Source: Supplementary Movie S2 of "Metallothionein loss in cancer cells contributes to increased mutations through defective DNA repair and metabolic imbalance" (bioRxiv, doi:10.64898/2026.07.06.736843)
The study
The authors use shRNA to lower MT2A, a zinc- and heavy-metal-binding metallothionein, in the human high-grade serous ovarian cancer line CAOV3, and test what this does to mutation, DNA repair and metabolism.

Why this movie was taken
It is part of a live-cell test of base excision repair. The cells carry the knockdown construct MT2A-KD2; a companion movie shows scrambled-shRNA control cells. Cells were transfected with a synthetic DNA probe containing deoxyuracil, a lesion handled by base excision repair, flanked by mirror-image L-DNA to resist degradation. The probe carries the fluorophore CY5 and a quencher; strand cleavage at the lesion separates them so that CY5 can fluoresce. Single panel: grey is apparently a transmitted-light view of the cells, and red is presumably CY5 (no label in the frames). Widefield imaging, one frame per hour, 23 frames; the methods say movie imaging began 4 h after transfection. No clock or scale bar is visible; scale not given.

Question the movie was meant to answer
In MT2A-knockdown cells, does probe fluorescence appear, when and where in the cells, and how does it change over time?

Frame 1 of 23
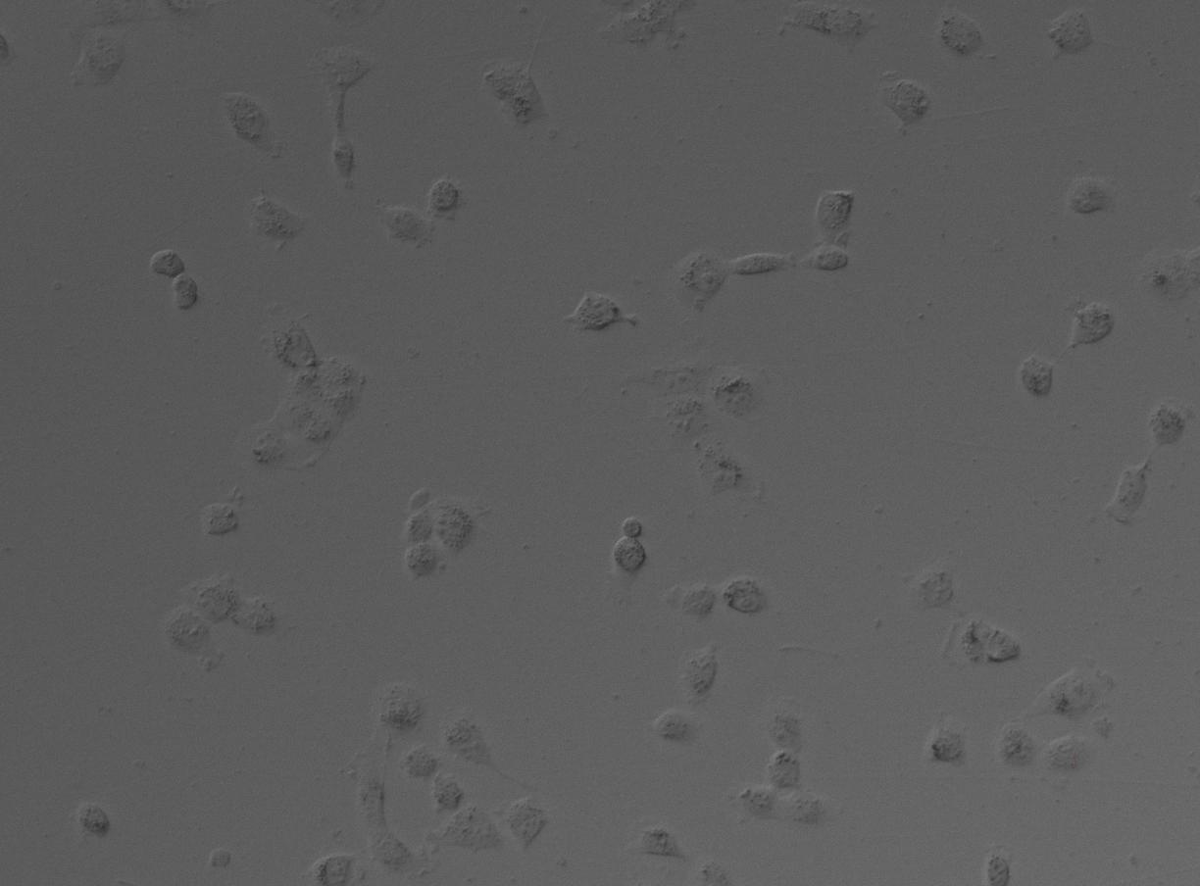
These are CAOV3 ovarian cancer cells depleted of MT2A, a small cysteine-rich protein that binds zinc and heavy metals, so the knockdown may alter the metal supply or redox state around repair enzymes. In base excision repair, a uracil-DNA glycosylase such as UNG removes uracil from DNA and APE1 cuts the backbone at the resulting abasic site; a polymerase and ligase then fill and seal the gap. The transfected probe reports only the early steps: once its strand is cut, CY5 escapes the quencher. A cell must therefore take up the probe, release it from endosomes or transfection complexes, and cut it before it lights up.

At this point, about 4 h after transfection, no cell shows visible CY5 fluorescence. Cleaved probe has either not accumulated or lies below the display threshold; because intact probe is dark, the frame cannot tell poor delivery from slow repair. The cells are sparse, single or in small islands. Some are flattened with thin margins or long processes, so they are attached, while others are compact and round, including a pair of unequal size. Rounding could reflect incomplete spreading, mitosis or transfection stress, and one frame cannot separate these.

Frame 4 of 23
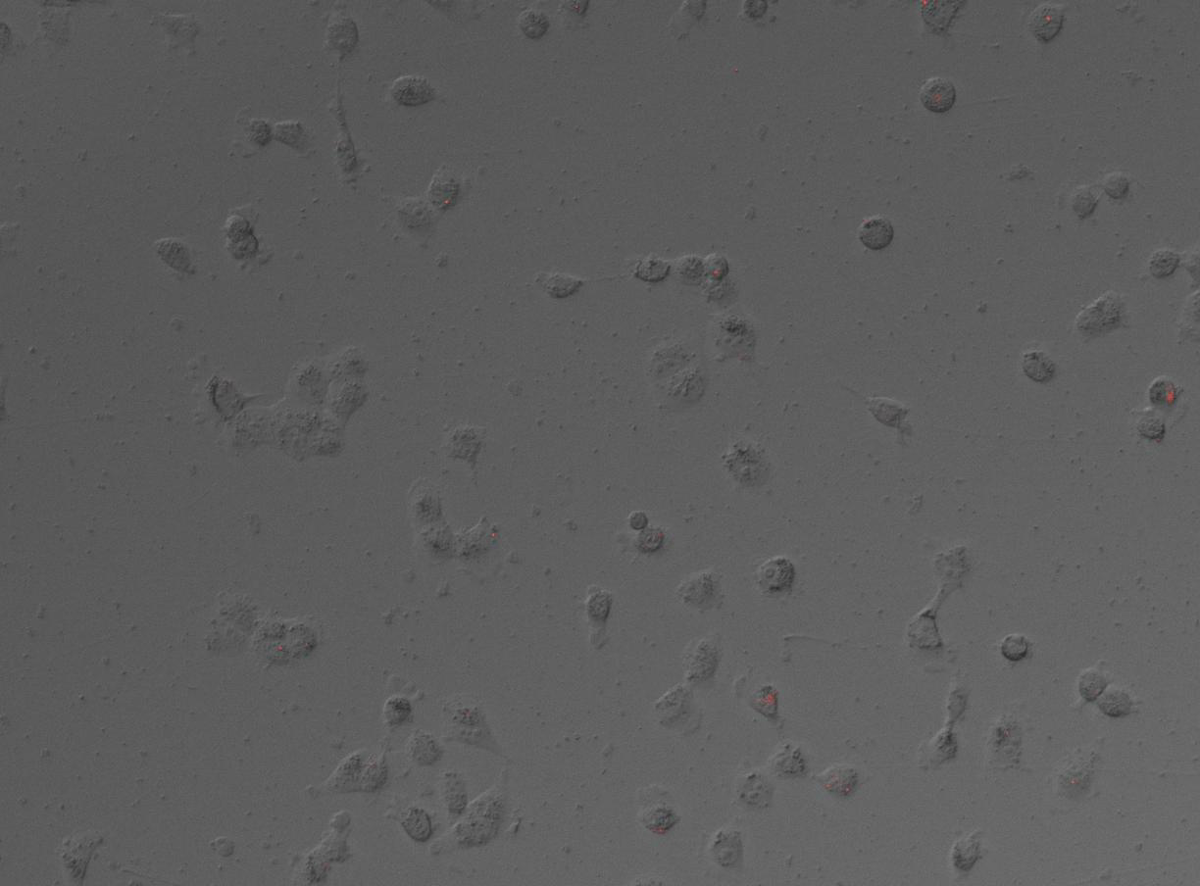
The cells have begun to show CY5 signal, about 5 to 7 h after transfection, so some probe has been taken up and some has lost its quenching. A few cells carry faint spots after one hour, and by now roughly a quarter do, a few of them brightly. The signal is punctate and often off-centre, not diffuse or filling the nucleus, which suggests probe held in endosomes or lipid complexes. Uracil excision there is doubtful, because UNG works in nuclei and mitochondria, so nuclease degradation or incomplete quenching of concentrated probe could contribute. Rare spots away from any cell support a complex-bound source, and fine particles settling over the substrate may be such complexes. Uneven uptake probably explains why many cells stay dark.

The cells keep migrating and dividing. One spread cell rounded up, showed a bar like a metaphase plate, and is now apparently two round daughters, so mitosis accounts for at least some rounding.

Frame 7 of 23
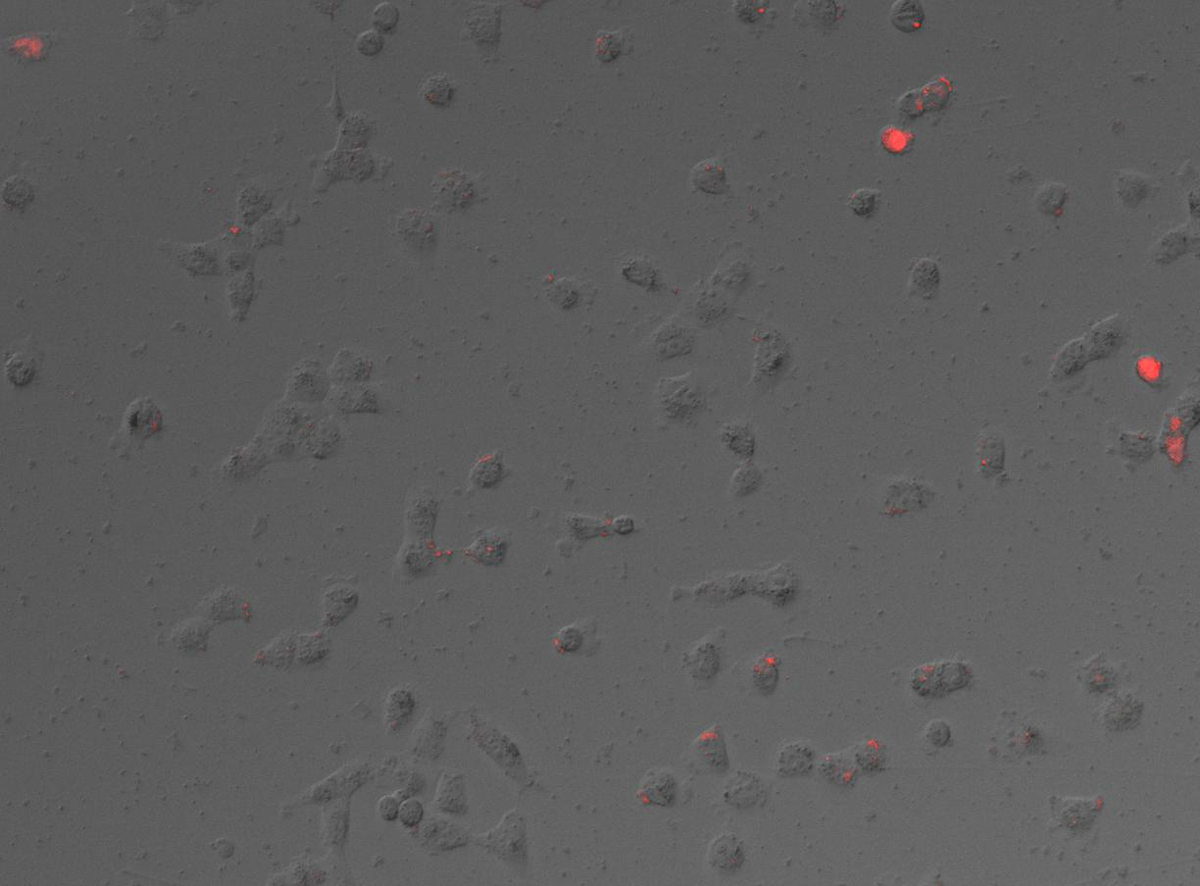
The cells are accumulating unquenched CY5 in two ways by about 10 h after transfection. Roughly half now carry puncta, mostly near their edges, as expected if vesicles or surface-bound complexes keep supplying probe. A string of spots also lies along a thin bridge between two neighbours.

A few cells instead become intensely bright, and this is fast. One near the upper right held only a few spots at about 8 h, but an hour later signal filled most of its body. Over that same hour a flat, dark cell at the upper left drew in and gained a broad bright patch. Near the right edge, another cell apparently went from elongated and spotted to compact and filled within the last hour. Such jumps fit endosomal rupture releasing probe to UNG and APE1. Compact cells could instead be dying, with leaky membranes and active nucleases, but the upper-left cell still has a dark margin around its patch, so complete filling is not the only form. Saturation hides any nuclear enrichment in the brightest.

The large island remains nearly dark, perhaps because tightly packed cells take up less probe. Other cells keep moving and spreading, so the brightest cells do not reflect the whole population.

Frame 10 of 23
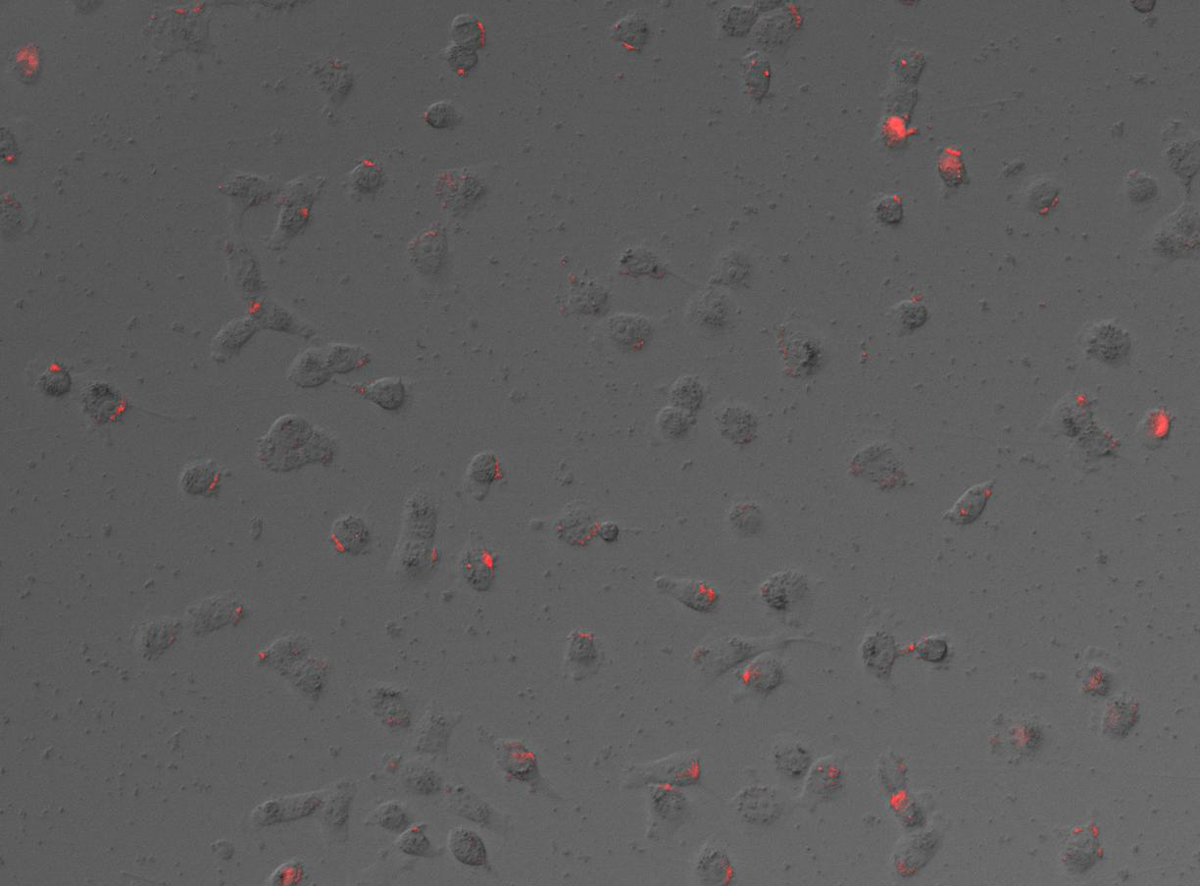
The cells keep accumulating unquenched CY5 through about 13 h after transfection, and most now carry some. The gain is mainly more and brighter puncta, often gathered into a cap at one edge while most of the body stays dark. Continued uptake could produce this, with cell movement sweeping surface complexes or vesicles together; one cell has its cap at the base of a long tail. Such signal still does not show nuclear repair.

Filling of the cell body remains rare. The neighbour of the bright upper-right cell separated from it and gained hazy interior signal beneath its cap, more gradually than the earlier jumps. Near the right edge, a bright cell was spread at about 12 h and one is compact at 13 h; they touched earlier, so identities are uncertain, but such shape changes weaken the dying-cell explanation.

The large island has broken into smaller groups that remain mostly dark, so packing alone may not explain low signal. A central cell rounded up and apparently divided, leaving two nearly dark daughters.

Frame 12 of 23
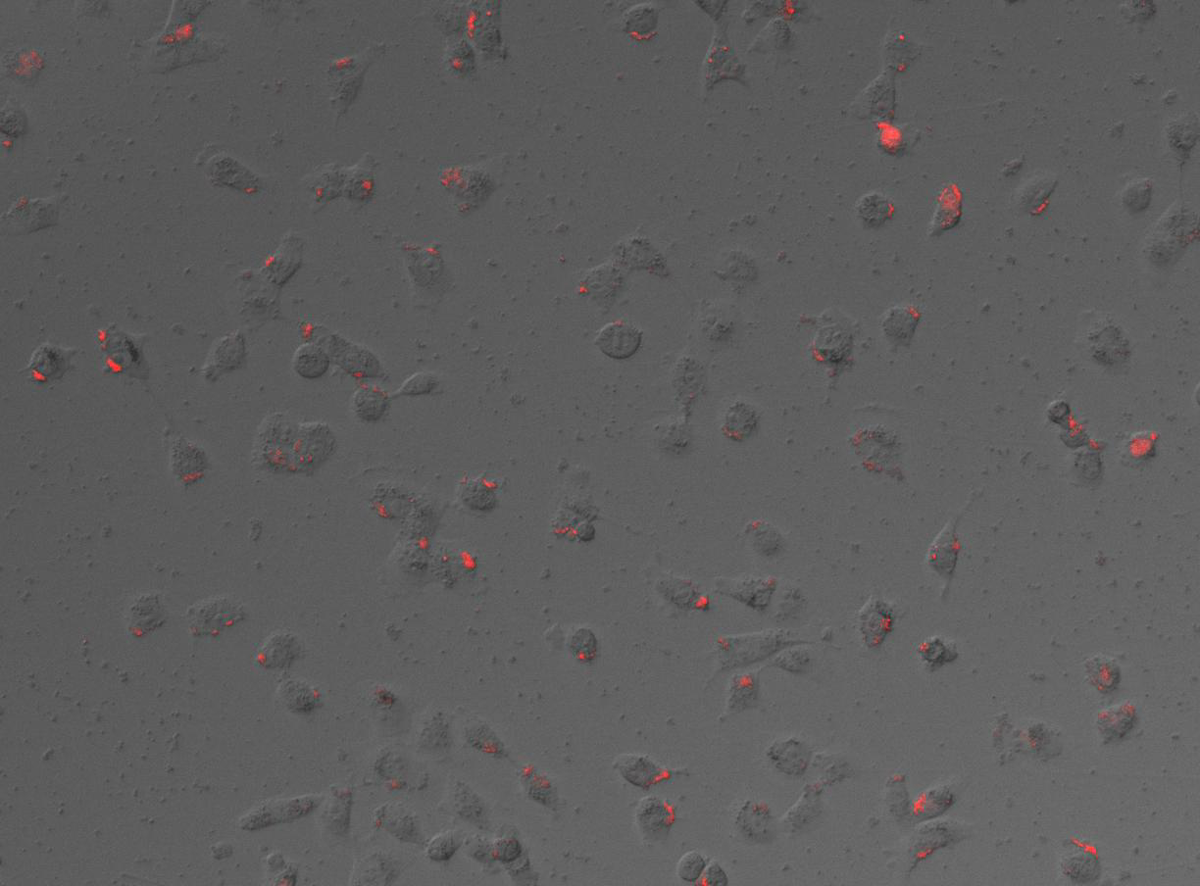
The cells are still gaining unquenched CY5 at about 15 h after transfection, but mainly by consolidating it: scattered puncta now often form larger, brighter clumps at cell edges and contacts. Vesicle fusion or clustering of complexes could do this.

Cell division offers a useful test. A central cell rounded up over this interval and now shows a bar like a metaphase plate, yet its CY5 stays in a thin cap at the cell margin. The nuclear envelope is normally disassembled by then, so this probe is probably held in vesicles or on the surface rather than kept out by the nucleus. At the lower edge, a capped cell apparently became two round daughters, with most visible signal on one, so division may also make signal uneven.

No new cell clearly filled. The two brightest remain filled, and the one near the right edge now has a thin spread margin, further weakening the dying-cell explanation. In two others, haze became fainter or more granular, perhaps through dye loss, sequestration or focus change.

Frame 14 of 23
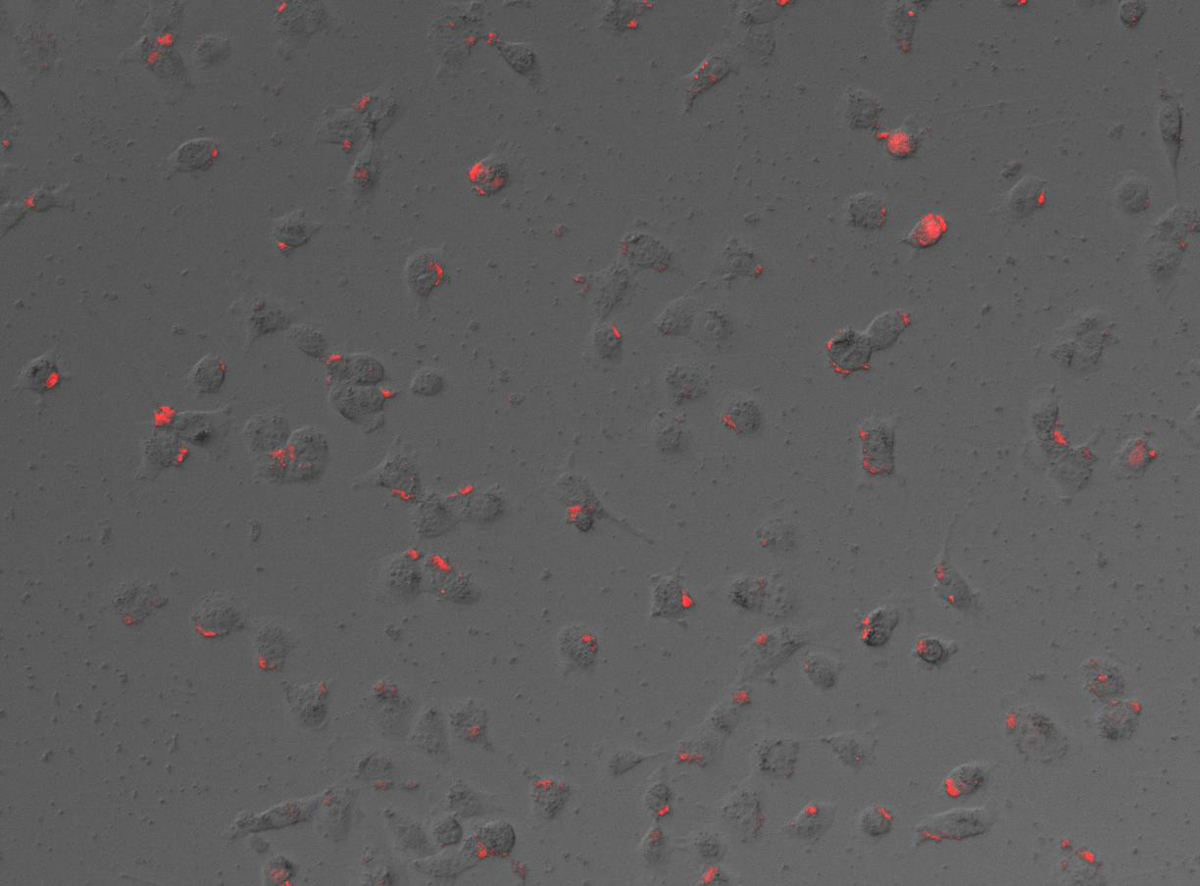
The cells with diffuse CY5 now give the best hint of probe reaching the nucleus, about 17 h after transfection. As the bright cell near the right edge flattened, its haze dimmed but stayed in a central oval, leaving the spread margin dark apart from edge spots. A nucleus would look like this, and UNG and APE1 work there, though with no nuclear marker thick perinuclear cytoplasm remains possible. The upper-right spindle-shaped cell also gained a brighter, rounded interior signal.

Diffuse signal is not permanent: haze in a cell at the upper left almost vanished while caps elsewhere persisted or grew. That argues against uniform bleaching and fits small cleaved fragments being lost or diluted, although thinning or focus could contribute.

The central metaphase cell divided within an hour. Its apparent daughters have separated, one with a CY5 cap and the other nearly dark, supporting uneven inheritance. Most other cells still hold only edge-bound clumps, so probable nuclear signal remains rare.

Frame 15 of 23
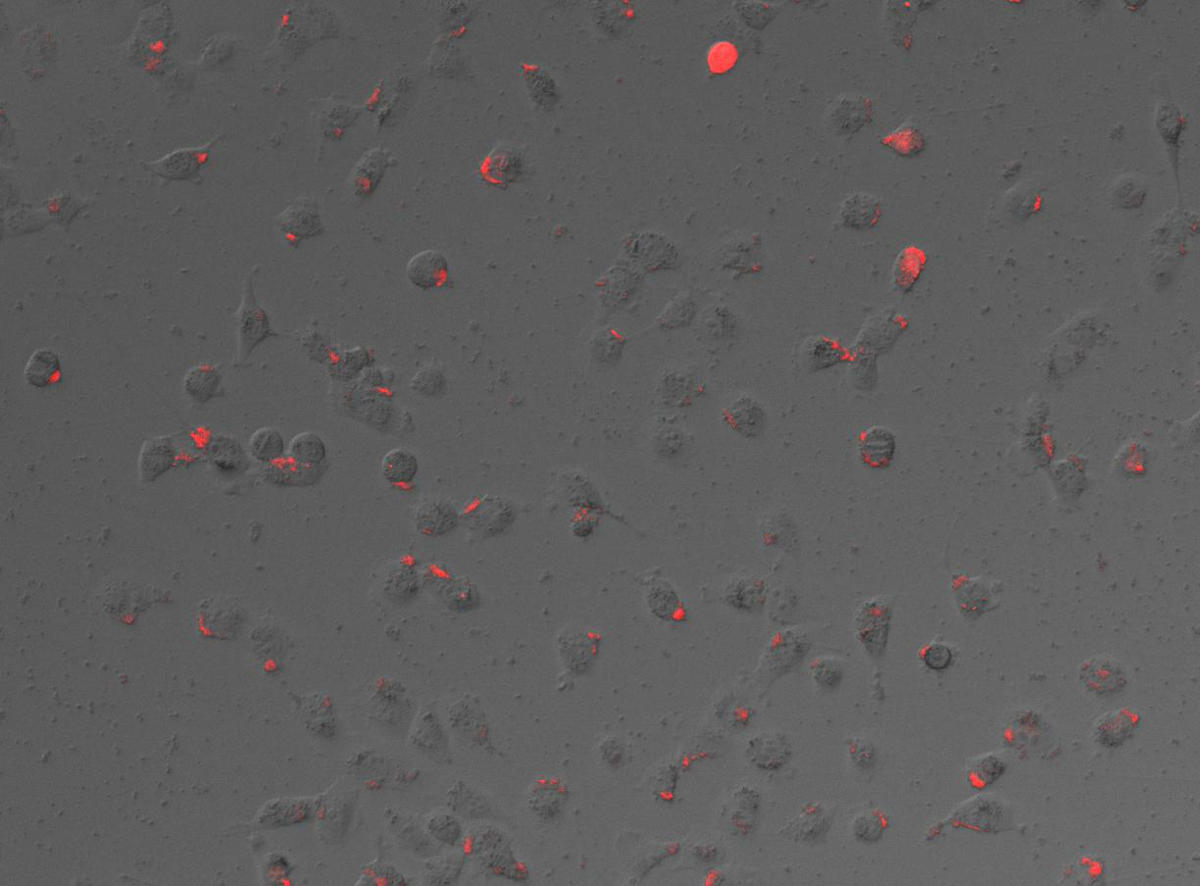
One more cell filled with CY5 by about 18 h after transfection, again abruptly. Near the top, an elongated cell with only a few spots is apparently now round and saturated from edge to edge. Endosomal rupture followed by cleavage could do this, but rounding at the same moment keeps cell death plausible. Mitosis could also explain the rounding, and saturation hides any chromosomes.

Mitosis alone does not spread the signal. An angular central cell rounded up within the hour and now shows parallel bars like a metaphase plate or separating chromosomes, yet its CY5 stays at the rim. Just above it, a round cell with a diagonal bar apparently divided, leaving most clumps on one daughter, another case of uneven inheritance.

The earlier nuclear hint is now weaker: the right-edge cell's central oval has become a smaller, patchier signal as the cell compacted. The long-filled upper-right cell has stayed in place but drawn out a tapered edge, with its signal more granular, while the filled spindle-shaped cell below it has migrated away. Both are apparently alive.

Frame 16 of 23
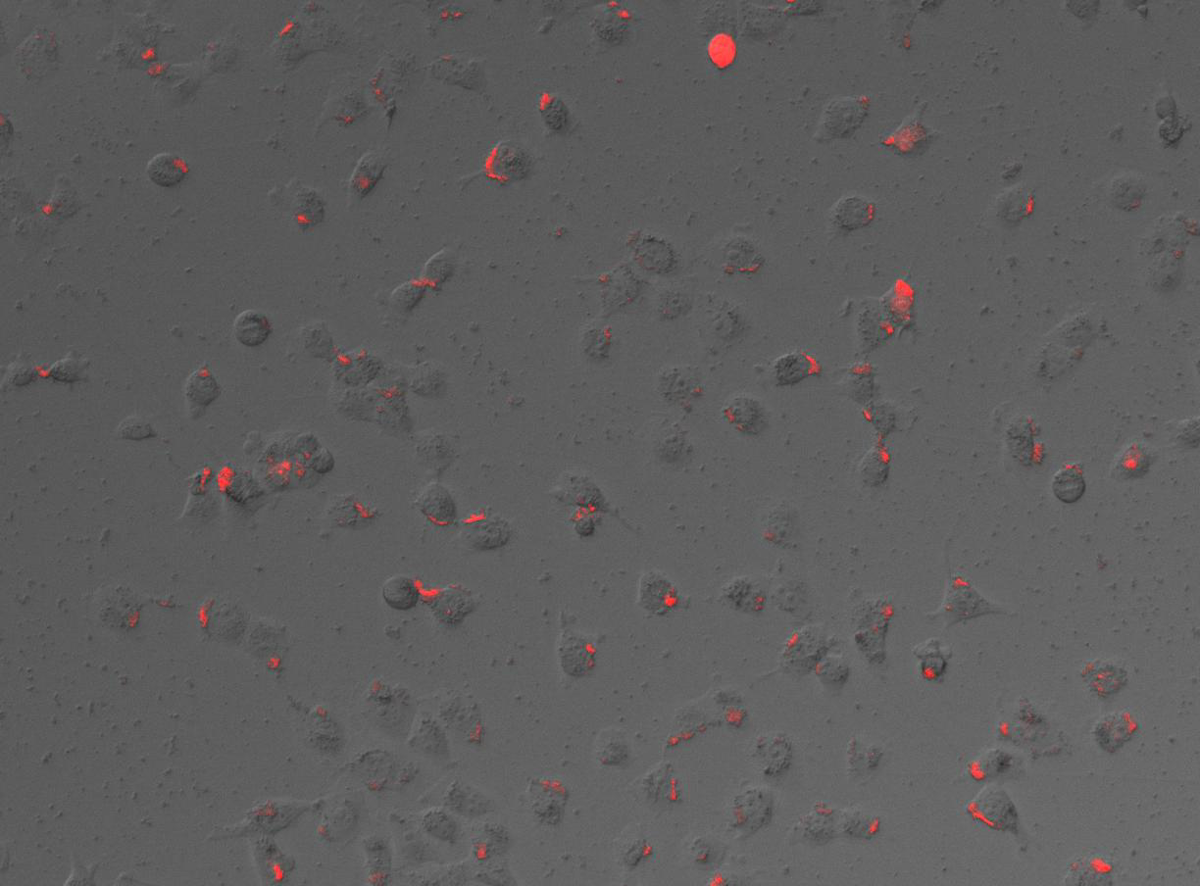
The cells are dividing, and division is now gathering CY5 between sister cells, about 19 h after transfection. Toward the left, two rounded cells with edge clumps have apparently each become a pair with signal at or near the junction. The central cell with parallel bars also apparently divided, leaving signal on both daughters and along their contact. In dividing Dictyostelium cells, beads stuck to the surface are carried to the cleavage furrow by cortical flow (PMC6562445), so surface-bound probe could collect there in the same way. Inheritance is therefore not always one-sided.

The filled spindle-shaped cell at the upper right has reached and spread against a neighbour, and its CY5 has separated into a bright edge cap and weaker, rounded interior haze. That haze fits nuclear or perinuclear probe. The long-filled cell above it has flattened, and its signal is weaker and granular, central with a mostly dark margin, which favours some vesicular probe. The newly filled cell remains compact and saturated without dividing, so death remains plausible and mitosis looks somewhat less likely.

